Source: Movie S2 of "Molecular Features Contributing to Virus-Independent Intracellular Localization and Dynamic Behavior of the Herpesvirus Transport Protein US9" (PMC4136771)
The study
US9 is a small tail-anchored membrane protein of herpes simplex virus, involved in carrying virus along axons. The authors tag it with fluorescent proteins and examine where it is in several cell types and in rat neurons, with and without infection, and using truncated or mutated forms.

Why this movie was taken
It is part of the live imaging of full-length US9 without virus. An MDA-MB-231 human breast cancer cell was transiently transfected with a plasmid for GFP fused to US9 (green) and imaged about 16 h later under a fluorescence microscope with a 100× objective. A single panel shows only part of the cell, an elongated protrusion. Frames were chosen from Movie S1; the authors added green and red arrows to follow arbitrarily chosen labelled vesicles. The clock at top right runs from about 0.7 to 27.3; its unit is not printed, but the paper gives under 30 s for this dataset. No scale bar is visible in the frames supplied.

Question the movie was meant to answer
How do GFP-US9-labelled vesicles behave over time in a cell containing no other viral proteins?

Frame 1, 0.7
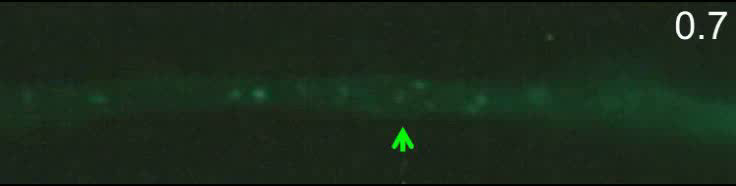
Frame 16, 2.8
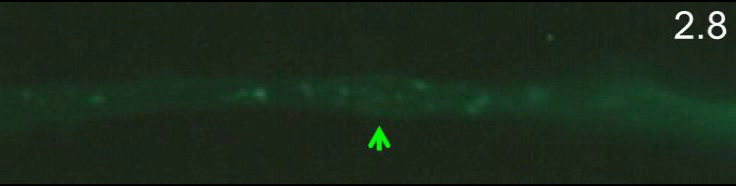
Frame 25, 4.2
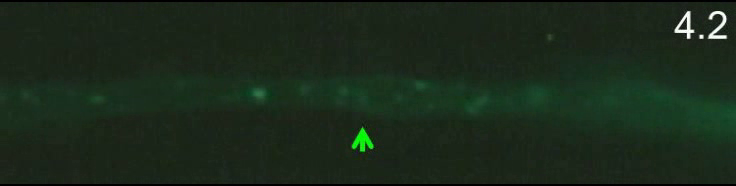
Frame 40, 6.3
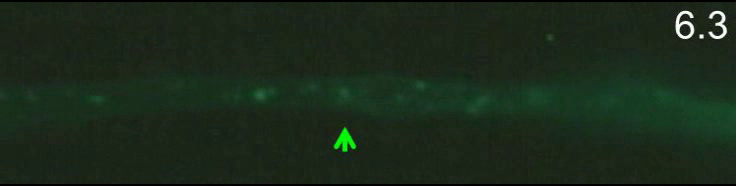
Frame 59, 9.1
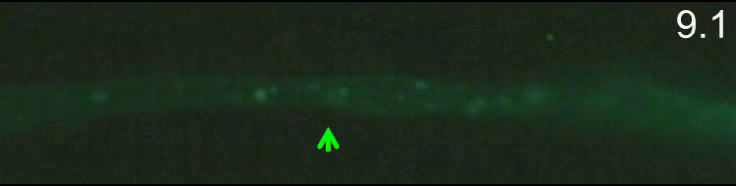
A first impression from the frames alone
GFP-US9 vesicles repeatedly stop at the same unmarked place beside the bright carrier. Seen: the companion starts at about this distance from the bright carrier (0.7-2.1). After the site empties, a punctum rests there again at 14.7-16.8. The vesicle under the first arrow slows there at 18.9-19.6, and the trailing spot sits there at 24.5-25.2. By eye the offset is nearly the same each time, and the site looks empty in between. Inference: the stop may be set by the place rather than by each vesicle, for example a microtubule end or crossing, an ER contact or an actin patch. The notes treat these as separate pauses. Chance, one vesicle returning to a tether, and identity swaps remain possible.

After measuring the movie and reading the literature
Shuttling vesicle, not a proven shared stopping place
In one recording of one cell, only two of four claimed stops beside a bright parked vesicle are clear turn-rounds, probably of one small vesicle shuttling to and fro; what makes it turn was not tested, and a special stopping place is not shown.

The tests that would establish a stopping place could not be run: there is no second cell and no label for microtubules, ER or actin. The tests that could be run go mostly against it. Everything below is one recording of one cell.

The reader saw four stops at one place beside the brightest parked GFP-US9 punctum. Movie S1, the finer-sampled parent, shows that two of the four are turning points. A small companion runs outward, turns at about 29-32 px and runs back. A punctum then crosses to about 13 px on the far side, returns, goes out again and turns at about 26-28 px. The path is nearly unbroken, and I take it as one punctum shuttling. That identity is inferred: the punctum is hidden during merges, its flux falls 23% between the left legs, and another punctum is equally bright.

The third visit is a pass-through at 1.7-3 px per image. At the preceding meeting, however, a bounce cannot be told from a crossing, so the one passing may be either vesicle. The fourth is a two-image stay by a punctum arriving inward from about 36 px; the trailing spot had gone back to the far side.

Counting leftward excursions from the bright punctum, 2 of 4 turn at the place, 1 passes and 1 turns short at 13-14 px. The two turns differ by 3.0-3.8 px, more than fit scatter. Puncta also reverse elsewhere in the shaft.

The site is not empty. A faint fixed signal persists in 19 of 19 images, which could favour a place, but it is broad and centred at about 23 px, short of both turns. Chance gives P=0.17-0.26 for two close turns and 0.02-0.05 for three within 3.5 px, a span the data exceed; the site was chosen after looking.

A pass does not refute a pause site: in worm axons about 73% of vesicles traverse such sites, and those already holding a stalled vesicle were set aside. Reversal at microtubule crossings, and by opposing motors alone, is also known. The source paper reports short movements and reversals and suggests track switching, but no recurrent site; Fig. 4 draws only the arrowed tracks.

Conclusion: local shuttling, about 0.65; different puncta turning by chance, about 0.18; a place-set stop, about 0.12. Turning is seen; its cause is untested. What is left as new is a description of one punctum's excursions. A longer recording with labelled microtubules and ER would decide it.

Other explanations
1. The place sets the stop (microtubule end or crossing, ER or actin). For: 2 turns and 1 brief stay lie within about 24-32 px; a pass does not exclude it, since known sites are usually traversed. Against: 1 of 4 leftward excursions passes, 1 turns short at 13-14 px, and the turns differ by more than fit scatter. Untested with labels. About 0.12.

2. The faint fixed structure is the obstacle or dock. For: present in 19/19 images. Against: broad, centred 5-9 px short of the turns, and it does not stop the arrowed vesicle. Included in the 0.12.

3. Two or more different puncta, each turning by chance. For: 23% flux difference and hidden merges; two turns this close have P=0.17-0.26. Against: nearly unbroken path. About 0.18.

4. A held vesicle moving in focus. For: site never dark. Against: continuous travel to and from it. About 0.03.

5. Codec, drift or held frames. For: held frames make one image look like a pause. Against: two separately encoded files agree and landmarks are stable. About 0.02.

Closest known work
PMC7873188 (opened), nearest: worm synaptic vesicle precursors pause at recurring kymograph positions taken as microtubule ends; about 73% traverse; sites with stalled vesicles were excluded because the causes cannot be separated. Same: pauses and traverses at one position. Differs: neurons; at least 10 traversing and 5 pausing vesicles per site, against 4 visits here.

PMC5482975 (opened): endolysosomes pass, pause, switch or reverse at imaged microtubule intersections. Differs: cytoskeleton seen.

PMC10662051 (opened): opposing motors alone give runs, pauses and reversals. Differs: in vitro.

PMC4136771 (source, opened): reversals of US9 vesicles in this dataset; no recurrent site.

PMC9866217, PMC3602541 (not opened): US9 in axonal sorting and transport.

Left as new: only the description of one GFP-US9 punctum's repeated excursions across a parked one in one cell.

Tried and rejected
Rejected: arrowed vesicle pausing at the site; trailing spot parked there at 24.5-25.2; truly empty site; drift or held frames as the source. Turning is also not special to this place: by eye, the kymograph shows other puncta reversing near S1 x=8-40 and 335-352, and the companion itself turns on the right of the carrier.

Measurements against my reading: raw fit amplitude fell from 46 to 33 between excursions and flux by 23%; exit-punctum flux is indistinguishable; the carrier's fitted flux varies (58, 50, 64), so brightness conservation could not settle whether puncta fuse or only overlap. Two-spot 1-D fits with no companion return a weak spot at about 19-27 px, treated as the fixed signal.

Unresolved: at S2 images 30-33 the leftward vesicle (about 22) meets a faint rightward one (about 8). Afterwards the right branch is 14 rising to 20 and the left branch, followed by the arrow, 10-14. A bounce or an arrow identity swap is possible; a crossing is not excluded.

